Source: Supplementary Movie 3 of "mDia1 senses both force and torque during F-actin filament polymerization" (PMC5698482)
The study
The authors use transverse magnetic tweezers to pull on single actin filaments in a flow channel (purified proteins, no cells). The formin fragment mDia1ΔN3 sits at the barbed end. They track bead position with 500 nM G-actin and no profilin, at different forces and with different attachments.

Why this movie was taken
It is a sample recording of one attachment design. The filament is held near its other end by a NEM-HMM-coated polystyrene bead stuck on the coverslip; biotin-mDia1ΔN3 at the barbed end is bound to a streptavidin-coated superparamagnetic bead. The magnets pull that bead a few degrees above the surface. Beads are imaged in greyscale; no marker for the filament is described, so bead position is the readout. The text available does not say which bead in the frame is which, what the forces are, or whether the force changes. Printed clock 0 to 75 s; 751 frames, many duplicated. Scale bar 10 µm.

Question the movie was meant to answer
Does the tethered bead's position change over time under force, and if so in what direction and how fast?

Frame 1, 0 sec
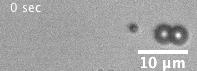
A single actin filament is held under tension between two beads, with an mDia1 formin as the link at its growing end. Near its other end, NEM-HMM, a chemically inactivated myosin fragment that grips actin without stepping, ties it to a polystyrene bead fixed to the coverslip. At the barbed end, the mDia1ΔN3 dimer is bound to the magnetic bead through biotin-streptavidin. From other work, the formin's FH2 domains encircle the barbed end and stay on while subunits add, each lengthening the filament by about 2.7 nm. Without profilin, FH1 cannot deliver profilin-actin, so monomers must reach the end directly; 500 nM should still favour growth. The experiment asks whether pulling on the formin changes this elongation. Because mDia1 follows the actin helix, attachments that restrict rotation could also build up torque.

The frame gives only a starting position: a small bead sits about 6 µm, centre to centre, from the nearer of two larger, touching beads. The filament is invisible, so this spacing need not equal its length. The tethered bead cannot be identified yet, and one frame cannot show growth. Steady movement along the pull would suggest elongation, although slippage, a change in force or a change in tether angle could also shift the bead.

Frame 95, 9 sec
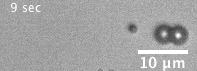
The small bead, probably the magnetic one carrying the formin, stays tethered and creeps outward, as slow elongation would make it do, though slippage is not excluded. The two large beads hold their positions, as surface-fixed beads should. Relative to them, the small bead ends roughly 0.17 µm farther away, several times its lengthwise jitter of 0.03 to 0.04 µm. Across the line to the large beads it wavers much more, over about 0.4 µm, as expected if thermal motion is swinging a bead on a flexible tether.

A displacement this small is what slow growth would produce. Direct monomer addition at 500 nM should give a few subunits per second, because from other work mDia1 hardly slows the barbed end (PMC6056239). The creep here, about 14 to 18 nm per second, would be some 5 to 7 subunits per second, so the FH2 dimer could be adding actin while holding the load. No sudden jump suggests detachment or a large slip.

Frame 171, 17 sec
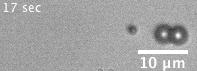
The formin link keeps holding the filament under load, and the tether lengthens a little more, at a pace that suits slow elongation. Averaged over its jitter, the small bead finishes about 0.1 µm farther from the fixed pair, moving outward and back by a few hundredths of a micrometre on the way. Its sideways displacement at the end is larger, roughly 0.2 µm; subunit addition would lengthen the tether rather than swing it, so this is probably Brownian motion.

The net gain of about 0.1 µm corresponds to some 4 to 5 subunits per second, close to what direct monomer addition at 500 nM can supply. The mDia1 dimer is therefore probably elongating the filament at an ordinary rate, although slow slippage at the NEM-HMM anchor would look the same. A strongly force-accelerated phase did not occur here, since it would have carried the bead much farther. The bead shows no abrupt jump that would suggest a large slip or detachment.

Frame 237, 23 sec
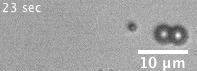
The mDia1 link still holds, but the filament almost stops lengthening over these 6 s. The averaged distance from the fixed pair grows by only about 0.02 µm, where 4 subunits per second would have added about 0.07 µm. The bead mostly swings sideways, reverses on the way, and finishes about 0.5 µm across the tether from where it started after one sharp step of nearly 0.4 µm. Movement that reverses and runs across the pull is better explained by thermal motion than by subunit addition. Taut tethers resist stretching far more than swinging, so large sideways excursions with little lengthwise motion fit a filament that is still intact and loaded.

The size of the swing also hints at the load. A sideways spread near 0.12 µm (standard deviation) on a tether of about 6.5 µm would imply roughly 2 pN, though this is a guess because the anchor point and effective length are uncertain. The lull could be chance, a formin pause or a change in bead height; the bead's position alone cannot say.

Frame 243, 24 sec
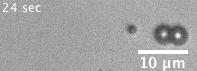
The bead linked to mDia1 swings back across the tether, and this says more about the filament's tension than about its growth. In about 0.6 s it moves nearly 0.5 µm sideways, roughly 0.3 µm of it in the first 0.2 s. This undoes the last excursion, while its distance from the fixed pair changes by less than 0.1 µm. Elongation cannot contribute visibly here: at a few subunits per second the FH2 dimer would add only two or three actins, less than 10 nm.

The return supports the thermal explanation for the last sideways displacement. The magnetic pull probably supplies a weak restoring force that realigns the filament, while solvent collisions keep knocking the bead off line. For a micrometre-sized bead under 1 to 2 pN, viscous drag would let it relax in 0.1 s or less, which fits this speed, though load and bead size are guesses. The swing stays bounded, so the formin and NEM-HMM attachments still appear to hold.

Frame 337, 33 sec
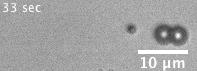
The mDia1-capped filament stays tethered and lengthens by about 0.1 µm in these 9 s, slowly and unevenly. The formin-linked bead gains only a few hundredths of a micrometre up to about 29 s, stays flat to about 32 s, then moves some 0.06 µm farther from the fixed pair in the last second or so. The whole gain equals about 4 subunits per second, so it fits direct addition, but most of the stretch ran well below that. The late step is about twice the lengthwise jitter and persists for several positions; a short run of faster addition, a small slip at NEM-HMM or a change in bead height could each produce it. It is too small to indicate a large formin slippage.

Sideways, the bead keeps swinging over about 0.4 µm with a spread near 0.1 µm, about as before. That would suggest a load of roughly 2 to 3 pN on a tether of about 6.5 µm, so nothing here points to a change in tension.

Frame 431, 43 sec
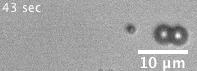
The mDia1-bound filament stays tethered and lengthens more clearly than in the previous interval. The formin-linked bead hardly shifts for the first couple of seconds, then moves outward fairly steadily and ends about 0.16 µm farther from the fixed pair. That is several times its lengthwise jitter and would equal about 6 subunits per second, near the upper end for direct monomer addition at 500 nM. Together, the gains add up to about 0.5 µm in 43 s, or roughly 4 to 5 subunits per second. This favours monomer addition at an ordinary rate, although slow slip at NEM-HMM is not excluded.

Sideways, the bead wanders over about 0.4 µm and reverses, with a spread still near 0.1 µm, so the tension has not visibly changed.

If mDia1 tracks the helix, 0.16 µm of growth would involve roughly 2 turns. Any twist stored between the two attachments is invisible here, so torque slowing remains a guess.

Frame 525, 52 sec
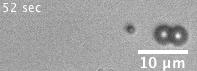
The mDia1-bound filament has probably lengthened a little more, at the same slow average pace. The formin-linked bead holds its distance from the fixed pair for about 4 s, then climbs to roughly 0.1 µm farther out by the end. That gain is gradual, so it should not be read as a burst of addition; it averages about 3 to 4 subunits per second.

The cumulative change is more telling. Spacing along the pull is now about 6.85 µm, against 6.24 µm at the start, giving a gain of about 0.6 µm, or roughly 4 to 5 subunits per second. Tether tilt cannot supply this: flattening a filament of this length from 5 degrees adds only about 0.03 µm. Elongation through the formin therefore looks likelier, though actin slipping at the NEM-HMM anchor remains possible. The bead's reversing sideways motion, with a spread near 0.1 µm, fits a tether that is still loaded.

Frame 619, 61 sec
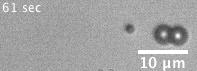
The mDia1-bound filament keeps its load and lengthens only slightly, at about half its earlier average pace. Relative to the fixed pair, the formin-linked bead is nearly flat from about 54 to 58 s and ends roughly 0.06 µm farther out, so the spacing is now about 6.9 µm. This would equal some 2 to 3 subunits per second. The bead's sideways wander covers about 0.5 µm and still reverses, including one brief swing toward the line of the fixed beads.

The persistence of the gain bears on torque. If the FH2 dimer follows the helix, a total gain of about 0.7 µm would mean roughly 9 to 10 turns. Held fully at both ends of so short a filament, that twist should strongly oppose addition or coil the filament and draw the bead inward. No inward drift appears, so if growth is real, twist is probably escaping, perhaps through a swivelling attachment or rotational slip at the formin. The slower stretches could be partial twist build-up, but this is a guess, and slippage at NEM-HMM remains an alternative source of lengthening.

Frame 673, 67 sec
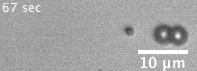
The mDia1-held filament remains loaded and lengthens by about 0.1 µm in these 6 s, most of it before the final second. The formin-linked bead's distance from the fixed pair rises by about 0.07 µm between roughly 63 and 65 s, then is nearly flat around 7.0 µm. If all of this is growth it would be about 7 subunits per second over the interval, somewhat above the average so far; a small slip at NEM-HMM could contribute. In the last second the bead moves about 0.3 µm sideways, toward the line of the fixed beads, with almost no lengthwise change, so that swing is thermal and adds nothing to the case for growth.

Sideways, the bead reverses before this last swing and covers about 0.5 µm overall. Its spread, near 0.14 µm over a roughly 7 µm tether, suggests a load of between 1 and 2 pN, a little lower than the earlier spread implied. A looser tether or chance could widen the swings. The bead neither escapes nor drifts inward, so both attachments apparently hold and twist-driven coiling is still not evident.

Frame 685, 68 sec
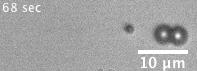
The tethered bead swings almost entirely across the filament, so this second tells us about tension and not about mDia1-driven growth. Over about 0.6 s the formin-linked bead wanders 0.4 to 0.5 µm away from the line of the fixed beads. It then returns nearly all the way within about 0.2 s and swings out again. Its lengthwise position changes by less than about 0.1 µm. At 4 subunits per second, the FH2 dimer would add only about 0.01 µm here, far below that jitter.

Repeated excursions and fast return are what Brownian motion on a taut tether should produce, and the speed fits a relaxation of 0.1 s or less, as guessed for a load of 1 to 2 pN. The bead keeps its spacing near 7.0 µm through swings in both directions, so pivoting does not noticeably change the lengthwise reading and the slow gain is not a by-product of these swings. Both attachments still appear to hold.

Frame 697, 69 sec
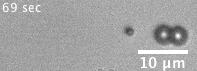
The mDia1-held filament pivots back toward the line of the fixed beads without measurably lengthening. Over about 1.2 s the formin-linked bead moves roughly 0.5 µm sideways in steps, with slight reversals. Its lengthwise position stays within about 0.1 µm. Four subunits per second would add only about 0.01 µm here, so the FH2 dimer's activity is out of reach.

This return is slower than the one about a second earlier, which took 0.2 s. Random kicks can prolong a return, so the speed of any one swing is weak evidence about load, and extra drag near the coverslip could slow relaxation. Weak channel flow could also contribute, but one excursion cannot separate these.

The spacing remains about 7.0 µm, so the earlier slow gain persists within error. With no escape or large inward retreat, both attachments apparently still hold.

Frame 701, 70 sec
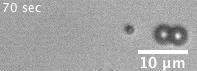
The filament pivots away from the line of the fixed beads again, driven by thermal motion and not by mDia1 adding actin. The formin-linked bead moves about 0.3 to 0.4 µm sideways, nearly all in the first 0.2 s, then pauses, while its lengthwise position stays within 0.1 µm. At 4 subunits per second, the FH2 dimer would add at most one or two subunits, a few nanometres, far below the jitter.

A bead around a micrometre across, diffusing freely in water, would typically cover about 0.4 µm along one axis in 0.2 s, so thermal kicks alone could supply this step on a tether that resists swinging only weakly. The prompt reversal makes steady channel flow less likely as the cause of the previous slow return, which was probably just a chance run of kicks.

Spacing dips slightly, to about 6.95 to 7.0 µm, close to the jitter and perhaps a change in bead height. Both attachments still appear to hold and the slow gain persists.

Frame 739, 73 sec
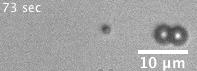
The connection holding the magnetic bead has given way, or slipped massively. For about 3.5 s the bead stays near 7.0 to 7.1 µm spacing; then, within about 0.2 s, it moves roughly 4.5 µm outward, with almost no sideways shift, while the polystyrene beads stay put. Matching that by elongation would need about 1,700 subunits, more than 8,000 per second, whereas direct addition at 500 nM gives only a few. The mDia1 dimer cannot have grown this length.

The outward run shows that the small bead is the magnetically pulled one and that the filament had been restraining it. A load near 1 pN could drag a bead this size several micrometres in about 0.1 s, so release probably came just beforehand. The FH2 dimer may have left the barbed end, which from other work tension makes more likely (PMC5969902), actin may have snapped, or NEM-HMM may have let go; these look alike with an invisible filament. If the bead stops here, it was probably a partial anchor release; continued travel would mean full detachment.

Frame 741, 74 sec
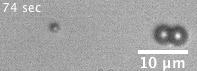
The magnetic bead is now almost certainly free of its anchor, pulled away by the magnets with no tether holding it. It travels another 10 µm outward in about 0.2 s, with only about 0.5 µm of sideways shift, to roughly 22 µm from the nearer fixed bead. It has not stopped, so this favours full detachment over the partial anchor release considered earlier; actin slipping through NEM-HMM would need about 15 µm of extra filament.

The fixed beads have not moved, so the break lies in the actin, at the formin's hold on the barbed end, at biotin-streptavidin, or at NEM-HMM. The invisible filament cannot tell us which. At about 50 µm per second, viscous drag on a micrometre-sized bead implies about 0.5 pN in open fluid, and more near the coverslip, so the pull is probably between 0.5 and a few piconewtons, in line with the 1 to 3 pN guessed from the swings. The run is nearly parallel to the former tether and passes about 1 µm to one side of the near polystyrene bead's centre, so NEM-HMM probably gripped the filament on that bead's flank. From the release onward, bead position reports drag and magnetic pull, not mDia1-driven elongation.

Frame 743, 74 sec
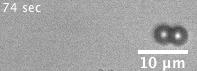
The magnetic bead has now left the field, which confirms complete loss of its tether to the surface. About 0.2 s earlier it was still about 22 µm from the nearer fixed bead. If it kept to the same path, it had to cover another 11 µm or so to disappear, so it is still moving at no less than about 50 to 55 µm per second, as fast as in the step before. The magnets pull slightly upward, so it may also have risen out of focus, but a defocused bead would probably still leave a faint ring. Viscous drag at this speed again gives about 0.5 pN in open fluid, a lower limit near the surface, so a load of one to a few piconewtons before release remains plausible.

The polystyrene beads remain fixed, and any actin left on either side is invisible, so the broken link stays unidentified. The record of possible mDia1 elongation therefore ends before release, at a slow gain of about 0.8 µm in 74 s, or roughly 4 subunits per second on average, with slip at NEM-HMM not excluded.

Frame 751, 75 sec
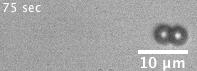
The system does not visibly change in this last second. The magnetic bead does not return and the polystyrene beads stay in place, so the release is permanent on this timescale. A bead still held by a long or slipping filament should have stayed in view or stopped at its limit. Its continued absence therefore agrees with full detachment, although it does not show whether the formin, the actin, the biotin-streptavidin bond or NEM-HMM gave way.

With no load-bearing tether left, these frames carry no information about elongation. Any actin still attached to the fixed bead, or carried off with mDia1, could go on adding or losing subunits unseen. What the movie supports is a slow outward gain of about 0.8 µm before release, consistent with about 4 subunits per second through the formin on average, then abrupt loss. One recording at an unstated force cannot show whether tension or trapped twist set that rate.

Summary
A single actin filament links a surface-fixed polystyrene bead, gripped through NEM-HMM, to a magnetic bead carrying mDia1ΔN3 at the barbed end. The formin dimer must hold the load while still letting actin subunits join. Over about 74 s the tether holds, and the magnetic bead moves slowly away from the fixed pair. Spacing along the pull rises from about 6.24 µm at 0 s to 6.5 µm at 24 s, 6.9 µm at 61 s and 7.05 µm just before release. The fixed beads shift together by less than 0.1 µm, and this is already subtracted, so stage drift is not the cause. Slow elongation through mDia1 is the likeliest explanation. Meanwhile thermal collisions swing the bead sideways by up to about 0.5 µm, while its lengthwise jitter is only 0.03 to 0.04 µm. Between 73 and 74 s the restraint fails: the bead runs outward at about 50 µm per second and is out of view within half a second. That run reports magnetic pull and drag, not polymerization.

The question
Yes, the position changes, outward along the tether. The gain is about 0.8 µm in 74 s, or 11 nm per second on average. If all of it is elongation, that is roughly 4 subunits per second, about what direct addition at 500 nM should give at an end that mDia1 hardly slows (PMC6056239). The pace is uneven: about 17 nm per second up to 16 s, 5 from 16 to 32 s, 13 from 32 to 49 s, then slower again apart from a brief rise near 64 s. The lull at 16 to 32 s is larger than counting noise in subunit addition should give, so pauses, small slips or changes in bead height probably contribute. The much faster movement at 73 to 74 s is tether loss. The movie answers direction clearly and average rate well. It cannot show how force affects the rate, because force is unstated and slip at NEM-HMM remains possible.

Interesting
The bead shows no sustained inward retreat, although 0.8 µm of helix-tracking growth would require about 11 turns. Twist may escape through a swivelling linkage or slip at the formin, and partial twist build-up might explain the slow stretches. A companion recording with the same kind of anchor but an anti-GST link creeps at a similar pace for 17 s, then runs at about 230 nm per second before release. The biotin-linked bead never does this, although once freed it travels about twice as fast, so its pull was probably not weaker. A biotin link that swivels less could be the reason, but slip in the companion or a different force history could also explain it. Confidence is low. Marking the magnetic bead to see its rotation, and comparing multi-point with single-bond attachments, would test this.

The sideways swings could serve as a built-in force gauge. Their spread, near 0.1 µm, suggests about 2 to 3 pN, and the drag on the freed bead gives at least 0.5 pN. The spread widens to about 0.14 µm after 50 s, which could mean lower tension or a loosening attachment. Confidence is low because bead size, height and camera exposure are uncertain. Calibrating magnet distance against high-speed fluctuations and the drag on freed beads would settle it.

The release is abrupt, with no clear acceleration in the preceding seconds. One bond probably failed rather than the filament sliding out gradually; that is moderately sure, but which bond is unknown. From other work, tension strongly speeds mDia1 dissociation from barbed ends (PMC5969902), so the formin is a plausible weak link. Sparse fluorescent labelling would show whether actin stays on the fixed bead or leaves with mDia1, and tether lifetimes at several forces would characterise it.

